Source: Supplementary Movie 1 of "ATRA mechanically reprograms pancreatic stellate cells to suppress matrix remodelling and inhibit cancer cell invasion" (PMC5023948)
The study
The authors treat primary, culture-activated human pancreatic stellate cells with all-trans retinoic acid (ATRA, a vitamin A metabolite; 1 µM for 10 days) or with vehicle (0.1% ethanol), and test how the cells interact mechanically with their surroundings.

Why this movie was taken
It is part of the traction force measurements. Trypsinised cells were plated on fibronectin-coated arrays of elastic micropillars and filmed in bright field at 37 °C; each pillar was tracked, and its displacement from its initial position times its stiffness gives the force. The movie shows computed heat maps, not the cells themselves: each dot is a pillar, coloured by force in pN (bar at right, 0 dark blue to 700 dark red). Left panel, control cell; right panel, ATRA-treated cell. The two panels differ in size, each with its own 10 µm scale bar. Recorded at 0.5 frames per second, every fifth frame kept (about 10 s apart), 10 min in all; some frames in the file are repeats. The caption does not say which spreading phase is shown.

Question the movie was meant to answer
How large are the forces on the pillars, where under each cell are they, how do they change over time, and do the two conditions differ?

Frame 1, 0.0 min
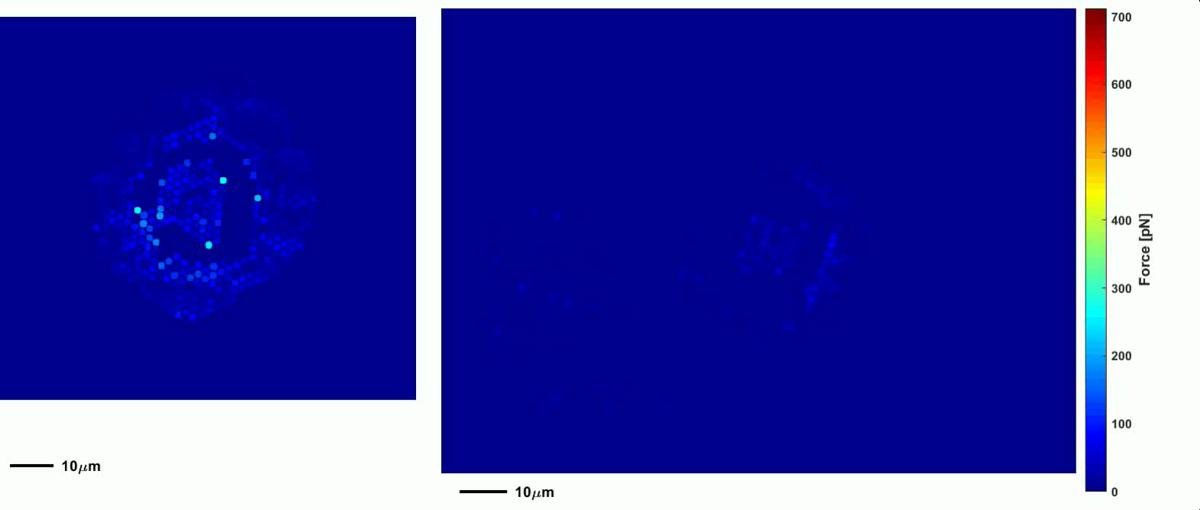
Pancreatic stellate cells are the fibroblast-like cells of the pancreas. At rest they store vitamin A; when activated, as in culture or around tumours, they become contractile, matrix-producing, myofibroblast-like cells. Such cells grip fibronectin through integrins, which talin and other adapters link to actin, and myosin II pulls on that actin. Here the pull bends elastic pillars, so each dot reports the load its local adhesions transmit. The experiment asks whether ATRA, which pushes these cells toward quiescence in other work, weakens that pull.

The control cell is already loading its substrate, though modestly. Pillars under a roughly round footprint about 50 µm across are deflected, mostly by about 100 pN or less, with a few isolated ones at 200–280 pN. The stronger ones lie in a broken ring and central patch, well inside a faint outer zone, so load is not concentrated at the outermost margin. Central signal needs caution, because the cell body can disturb bright-field pillar tracking.

The ATRA-treated cell transmits very little: a short arc of pillars, probably along one cell edge, and a weak cluster about 10 µm inward, all below roughly 100 pN. The spreading stage is unknown, so one frame cannot separate weak contractility from early adhesion.

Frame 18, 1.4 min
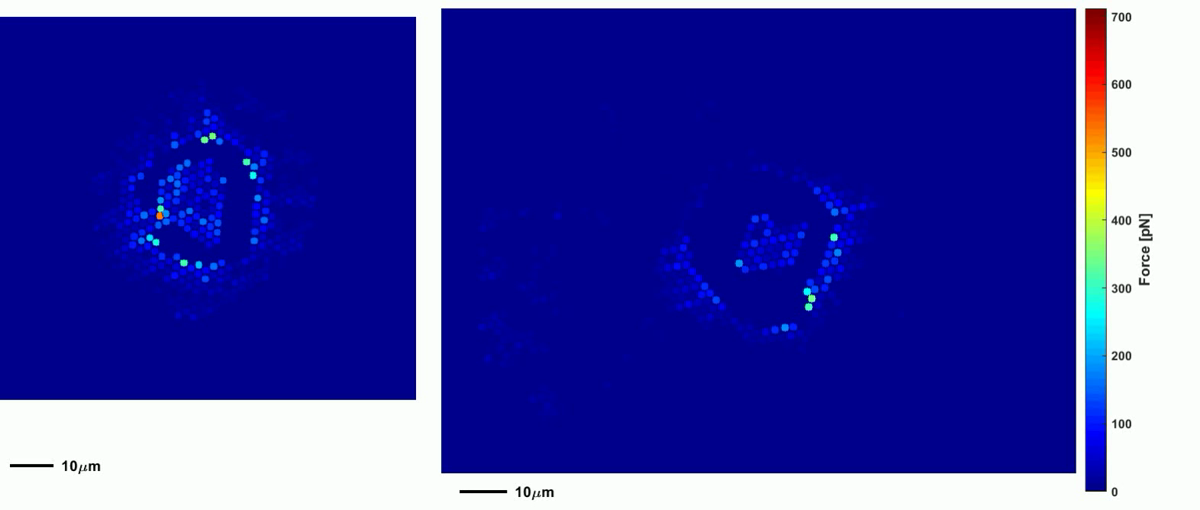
Both cells are loading their adhesions, and the ATRA-treated cell does so from almost nothing. Within about 30 s its edge arc reaches roughly 300 pN at the strongest pillars. Loading then slows, while weaker pillars on the opposite flank join, completing a patchy ring about 35–40 µm across with peaks near 350 pN. Near-simultaneous loading on separate sides suggests myosin II tensing a connected actin network, with local adhesions strengthening, probably through talin and vinculin. The near-zero start therefore does not show that this cell cannot pull; it may partly reflect when the pillars' zero position was set.

The control cell redistributes its load: the faint outer zone weakens, two isolated inner pillars relax, and force concentrates in the ring, where one pillar climbs to roughly 500 pN. This may reflect weak outer contacts letting go while inner adhesions mature. The control peak remains higher, but the gap has narrowed. Both central patches keep their tracking caveat.

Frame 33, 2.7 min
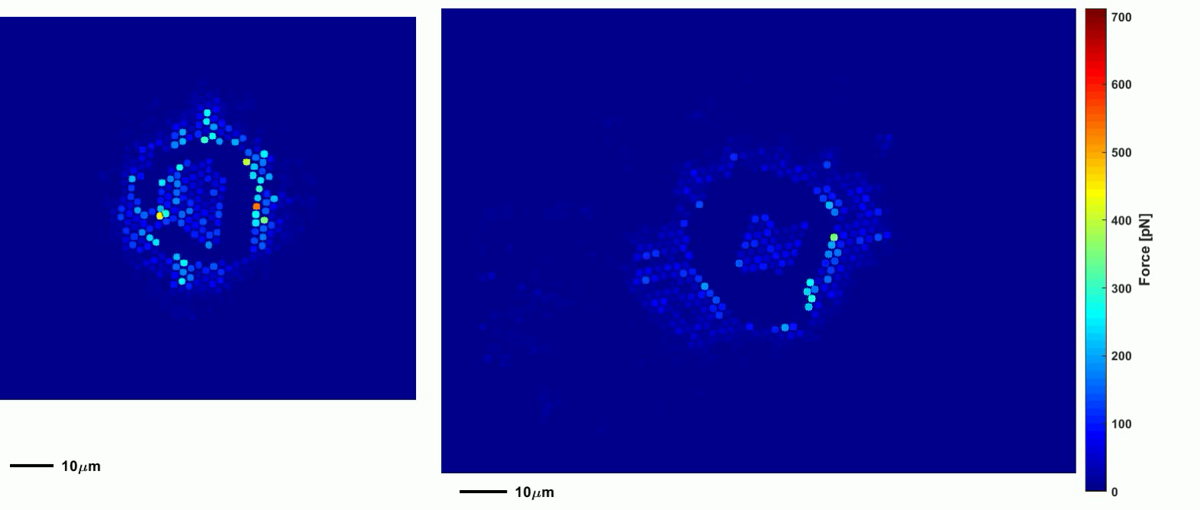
The two cells now differ in where they add load. The ATRA-treated cell recruits new pillars outward: weak fans, mostly below about 150 pN, spread several micrometres beyond the ring on both flanks, and faint contacts close its upper side. Loaded width grows to roughly 50–55 µm. Probably actin-driven protrusions are forming young integrin adhesions that tension has yet to strengthen. Its older contacts do not keep climbing: one pillar holds near 350 pN, while the cluster below it levels to about 250 pN as neighbours share the load.

The control cell instead intensifies a compact ring about 35 µm across. One flank builds gradually into a column of roughly 200–300 pN pillars, one exceeding 500 pN, while the earlier peak opposite eases to about 450 pN. This fits myosin II tension shifting among maturing adhesions, and the gap in peak force persists.

The ATRA cell's central patch barely changes, so it does not follow edge traction. The blank zone around it may be untracked pillars rather than zero force.

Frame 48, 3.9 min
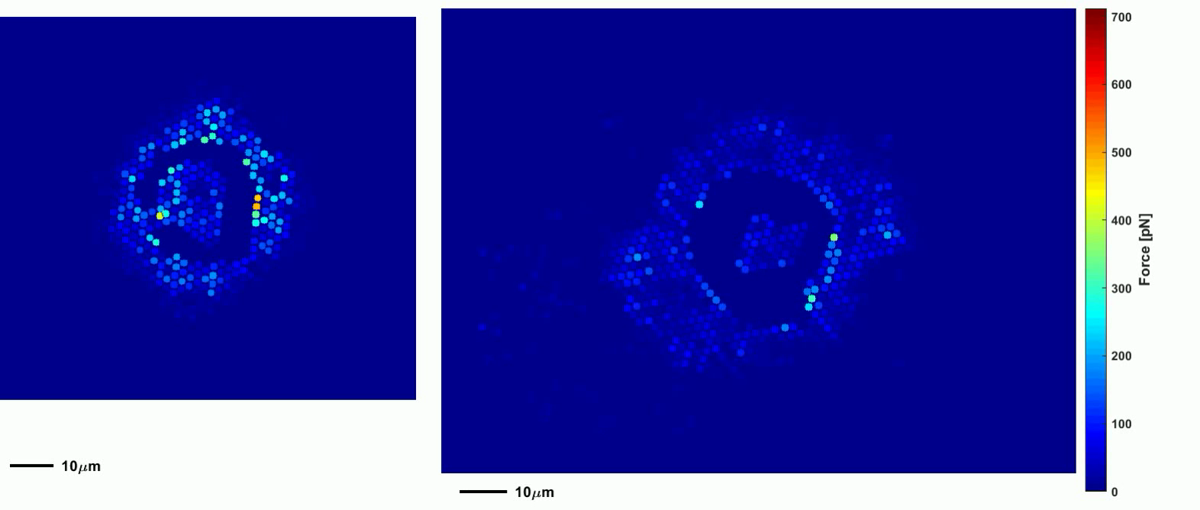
The ATRA-treated cell keeps spreading, now almost all round, while carrying little load per contact. Its upper margin gains a broad band of weakly deflected pillars, advancing roughly 6 µm in just over a minute, and the loaded area reaches about 60 µm across. Most new contacts stay below 100 pN; a few near the lateral tips reach 150–200 pN. Probably actin polymerisation drives the edge out, with retrograde flow gently tugging young integrin adhesions. The older ring stays put: its peak holds near 350 pN, some neighbours ease, and one pillar on the opposite flank climbs to about 230 pN.

The control cell also widens, to about 40 µm, but loads its new outer pillars to 150–250 pN. Its strongest pillar nears 600 pN, then eases to about 500 as an adjacent one rises, suggesting load-sharing between adhesions.

So spreading and force diverge: the ATRA cell covers more substrate with weaker traction per pillar, though only two cells are compared and their spreading stages may differ.

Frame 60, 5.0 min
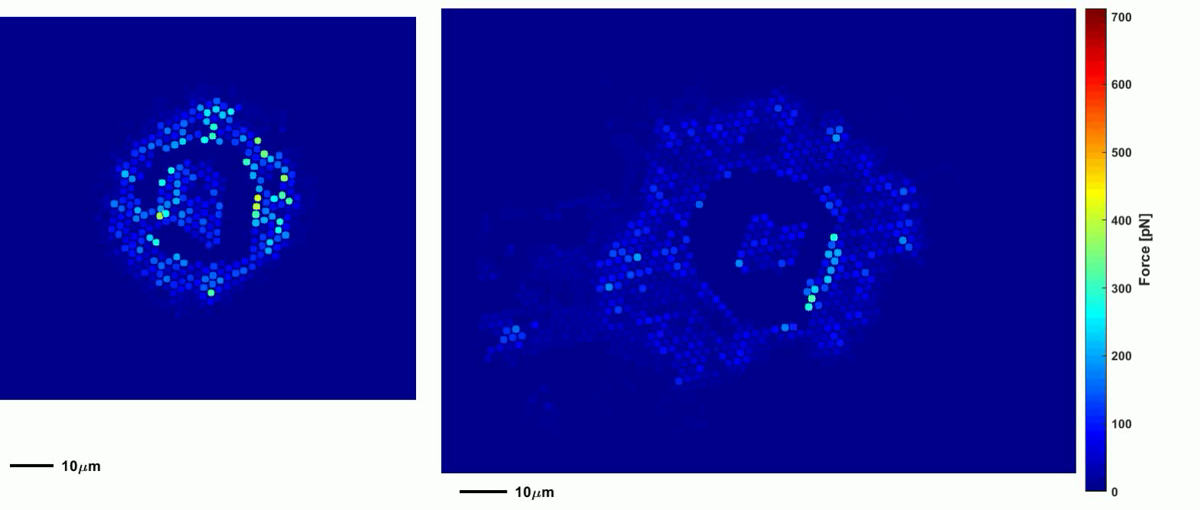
Both cells are spreading tension over more adhesions, but the control cell keeps the load per contact high. Its strongest inner column eases from about 490 to 400 pN, while several outer pillars on the same flank climb to roughly 310-370 pN. The strongly loaded zone widens only slightly, to a little over 40 µm, so this looks like outer adhesions strengthening under myosin II tension and taking over load, rather than the cell relaxing.

The ATRA-treated cell still expands, to about 70 µm wide, with its upper margin advancing roughly 5 µm. Most new contacts stay below 100 pN, with a few near 200. Its inner ring partly unloads: one pillar falls early from about 240 to 150 pN, and the opposite flank's peak drops from 350 to below 300 as neighbours rise, which fits load-sharing along one actin-linked row.

A cluster about 17 µm beyond its edge reaches 100-160 pN abruptly, after flickering signal nearby. A thin protrusion might be gripping there, but a neighbouring cell or disturbed pillar tracking is equally possible.

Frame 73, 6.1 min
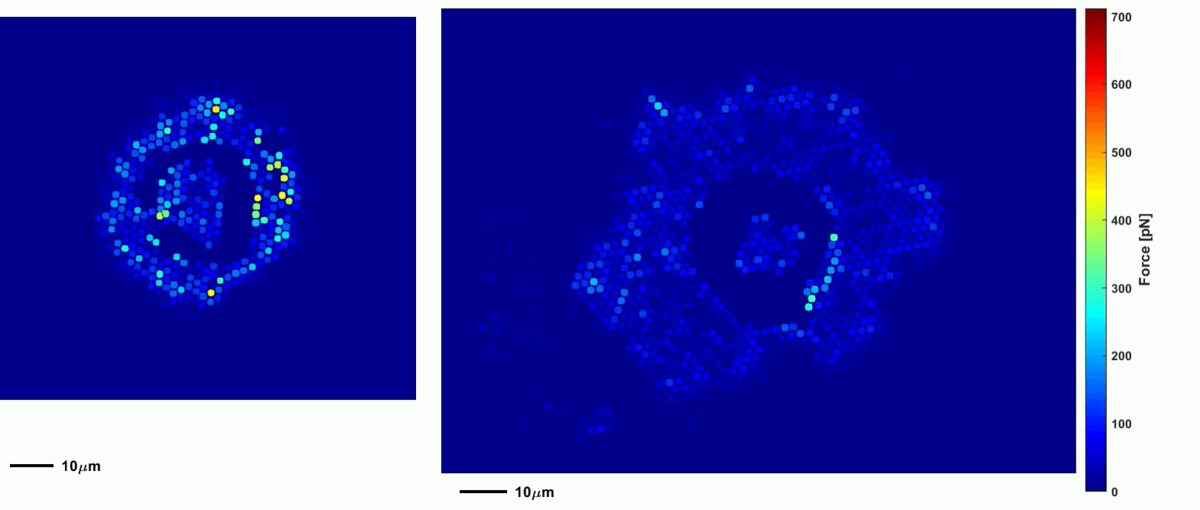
The control cell hands load outward from one row of adhesions to the next. Outer pillars at two opposite poles climb from roughly 230-320 to 430-450 pN, and several on the strongest flank reach 400-450, one briefly near 500. Just inside this rim, contacts that peaked around 5.2 min, at 330-420 pN, are already easing. The innermost column, beside the cell body, holds around 350-430, so load leaves the middle band rather than the oldest contacts. The strongly loaded zone widens by about 3 µm, to 45 µm. Probably the edge creeps forward, fresh adhesions there engage myosin-tensed actin, and those left behind turn over.

The ATRA-treated cell keeps advancing, about 5 µm on each lateral side, to nearly 80 µm wide. Most new contacts stay below 100 pN. A few margin pillars reach 200-300 pN, some releasing within about 20 s, perhaps protrusions gripping briefly without lasting reinforcement. Its inner row stays near 300 pN, so the earlier unloading has stopped.

The remote cluster moves several micrometres toward the cell within about 15 s, then fades. A mobile object disturbing pillar tracking now seems likelier than a gripping protrusion.

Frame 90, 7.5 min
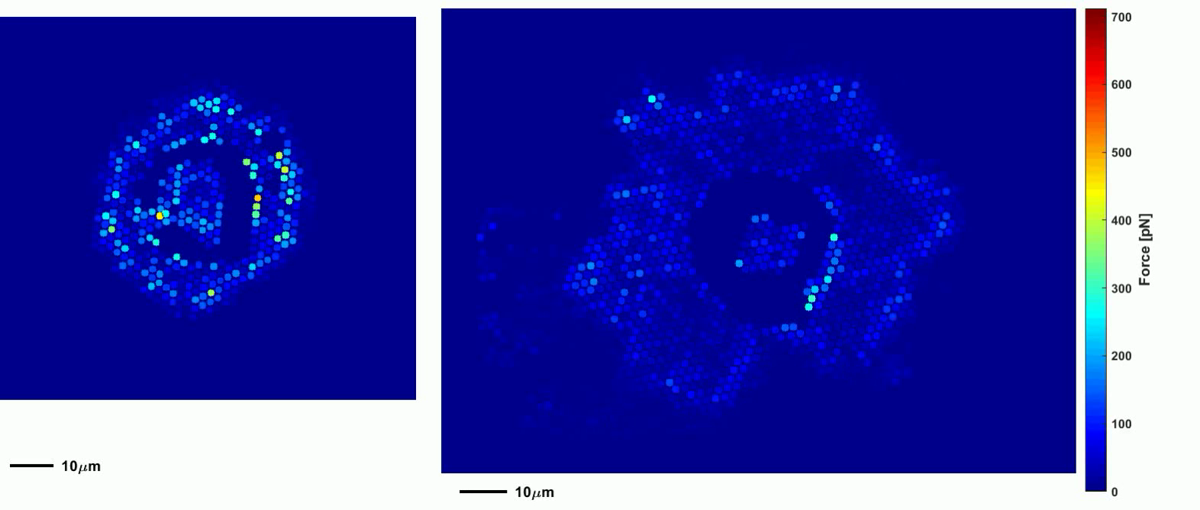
The control cell builds tension at its margin, then abruptly loses part of it. Until about 7.0 min, adhesions at both poles and along the strongest flank climb to roughly 480-530 pN; then, within one recorded step of about 10 s, half of the strongly loaded outer pillars drop by a third or more. The upper pole falls to roughly 270 pN and the opposite one to about 375, and the outer zone as a whole loses nearly a quarter of its load. The footprint does not shrink, and some inner pillars rise to 450-480 pN, though this takes up only about a tenth of what the rim lost. Outer adhesions may have slipped or turned over together while the cell stayed attached; a general fall in myosin II activity is less likely, since inner load rises. No earlier step in this cell is nearly so large, so a refocus or a break in its recording is equally plausible.

The ATRA-treated cell spreads more slowly, gaining only a few micrometres, and its margin becomes more lobed. Its inner row stays near 300 pN. On one upper projection load passes between successive pillars further out, the outermost holding near 270 pN for over a minute, and a lateral contact holds above 200 pN nearly as long. Reinforcement is possible at this margin, just uncommon. The remote cluster seems to reach the lower edge, making brief signal there doubtful as traction.

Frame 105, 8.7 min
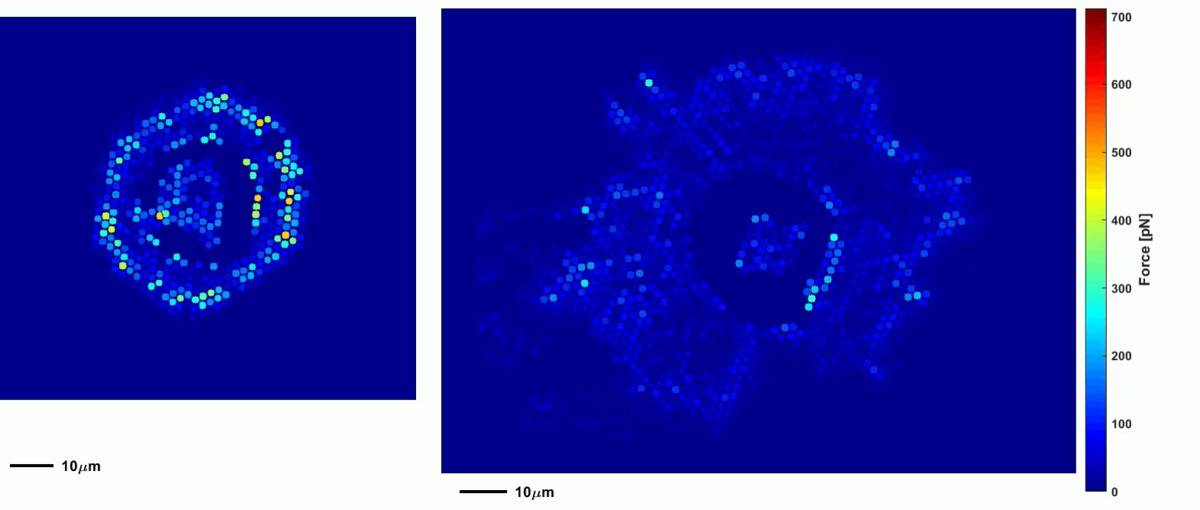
The control cell rebuilds the load on its margin, and its outer zone is back to the earlier total by about 8.0-8.2 min. The load returns mainly at new sites. Of the strongly loaded contacts that dropped, only about one in six has recovered by 8.7 min, while pillars a few micrometres further out gain instead and fill an almost continuous rim at 200-350 pN. Peaks of roughly 450-500 pN appear on the strongest flank and at a newly loaded shoulder near the upper pole. This outward shift fits adhesion turnover, with myosin II re-tensing the network through younger contacts; it does not tell whether the drop itself was a slip or a disturbance in the recording. Inner contacts hold at roughly 380-470 pN and the footprint barely widens.

The ATRA-treated cell turns its lobed margin into narrower projections. One upper projection relaxes, then loads a pillar about 4 µm further out to nearly 300 pN, suggesting that protrusions let go and regrip as they extend. Most margin contacts remain below 100 pN, and the inner row stays near 300. Toward the remote signal, a row lengthens and one pillar climbs within about half a minute to roughly 320 pN at 8.5 min, briefly above the inner row, then eases to 250. Isolated signal appeared outside first, so the moving object may contribute.

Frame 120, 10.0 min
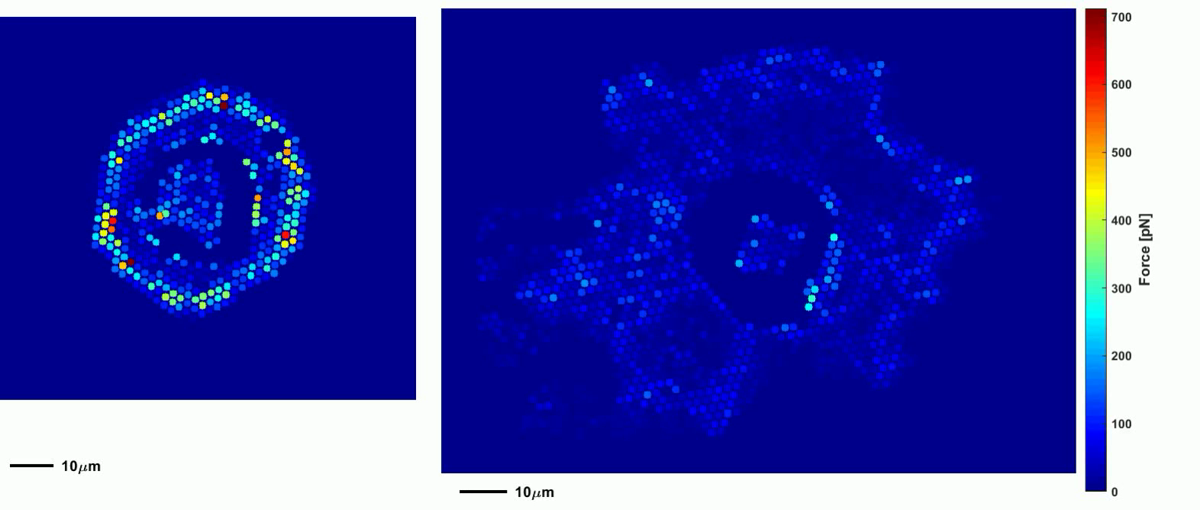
The control cell pushes its margin to the highest tension of the movie. At the upper pole the former leader keeps easing, from about 290 to 230 pN, while a pillar about 2 µm away climbs from 220 to the top of the force scale, near 700. A pillar on one lower flank rises from about 140 to a similar value within a minute, and others on opposite flanks pass 600. Contacts just inside the rim unload as those outside them load, so the rim strengthens while the footprint grows only a micrometre or two. The innermost column stays near 350-500 pN. This fits fresh edge adhesions engaging myosin-tensed actin through talin and vinculin, then turning over; whether load itself reinforces them is not shown.

The ATRA-treated cell fills in its projections instead. The upper one broadens with weakly loaded pillars while its strongest contact eases from nearly 300 to about 200 pN. A few flank contacts load and release within tens of seconds, and the inner row holds near 300.

So control load concentrates at a compact, strengthening rim, while the ATRA cell spreads wider with about 60 pN per loaded pillar against nearly 160. Summed over loaded pillars the cells differ far less, roughly 57 against 68 nN, so this is wider sharing of load more than a missing pull. In other fibroblasts continuous spreading is itself a low-force phase before a high-force one (PMC2581916), so two cells at unknown stages cannot separate drug from stage.

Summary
Stellate cells grip fibronectin through integrins, coupled to actin by talin and other adapters. Myosin II and actin flow pull on these contacts and bend the pillars. At 0.0 min the control cell carries modest, scattered loads and the ATRA-treated cell almost none. By 1.4 min the ATRA-treated cell loads an inner ring, peaking near 350 pN. From 2.7 min it spreads outward, from roughly 55 µm wide to about 100 µm by the end. Most new contacts stay below 100 pN, and its lobed margin grips and releases.

The control cell builds a compact ring near 35 µm across at 2.7 min, and this strongly loaded zone then widens steadily to about 50 µm. Load is handed outward: outer contacts rise, hold for a few minutes, and mostly ease once pillars further out take up load. Just after 7.0 min the outer zone loses nearly a quarter of its load in one recorded step, regains the total by about 8.2 min mostly at new, outer sites, and reaches the top of the scale, about 700 pN, by 10.0 min. The likely mechanism is an advancing edge whose fresh adhesions engage myosin-tensed actin strongly in the control cell and only weakly in the treated one.

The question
The movie answers partly. Forces rise in both cells, but the control cell's reach 600-700 pN at single pillars, while the ATRA-treated cell's peak near 370 pN (3.4 min). Control load moves from an inner ring (2.7 min) to a nearly continuous margin (10.0 min). The ATRA-treated cell keeps its steadiest high loads on an inner row (5.0-10.0 min), with a weak, patchy margin that only briefly matches it. At 10.0 min the mean load per loaded pillar is about 160 pN in the control and 60 pN in the treated cell. The treated cell loads about twice as many pillars, so the sums of force magnitudes are much closer, about 68 and 57 nN counting pillars above 25 pN, or 66 and 41 nN above 50 pN. Whether ATRA causes the difference is not shown: there is one cell per condition, and their spreading stages are unknown. In other fibroblasts continuous spreading exerts little traction and a later phase exerts much more (PMC2581916). In other work ATRA lowers actomyosin-dependent matrix organisation by these cells (PMC4931506), which fits the weaker contacts but is not tested here. The maps also lack force direction, and central signal may partly reflect disturbed tracking.

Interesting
First, both cells keep loading the same inner pillars after the margin moves outward: the ATRA-treated row from 1.4 min, the control column from 2.7 min. Early adhesions may mature in place. I am sure of the persistence but not of its cause: these pillars all lie within about 3 µm of the blank zone around the cell body, and cell bodies are known to distort pillar images (PMC2581916). Paxillin or zyxin imaging with fluorescent pillars would test it.

Second, the ATRA-treated cell loads many more pillars weakly, so its summed load differs far less than its peaks, and from about 5 to 7 min the two sums above 25 pN are nearly equal. ATRA might change how force is distributed as well as its size. This is a guess from two cells, and the sum depends on how weak pillars are counted; comparing many cells at equal spread area would test it.

Third, the control cell's load loss after 7.0 min stands out: half of its strongly loaded outer contacts drop together, and most never recover. Coordinated slip within a connected actin network is possible, but confidence is low, since a refocus or a gap in that recording would look the same. Testing would combine cell-free reference pillars, simultaneous vinculin and actin imaging, and mild myosin inhibition.

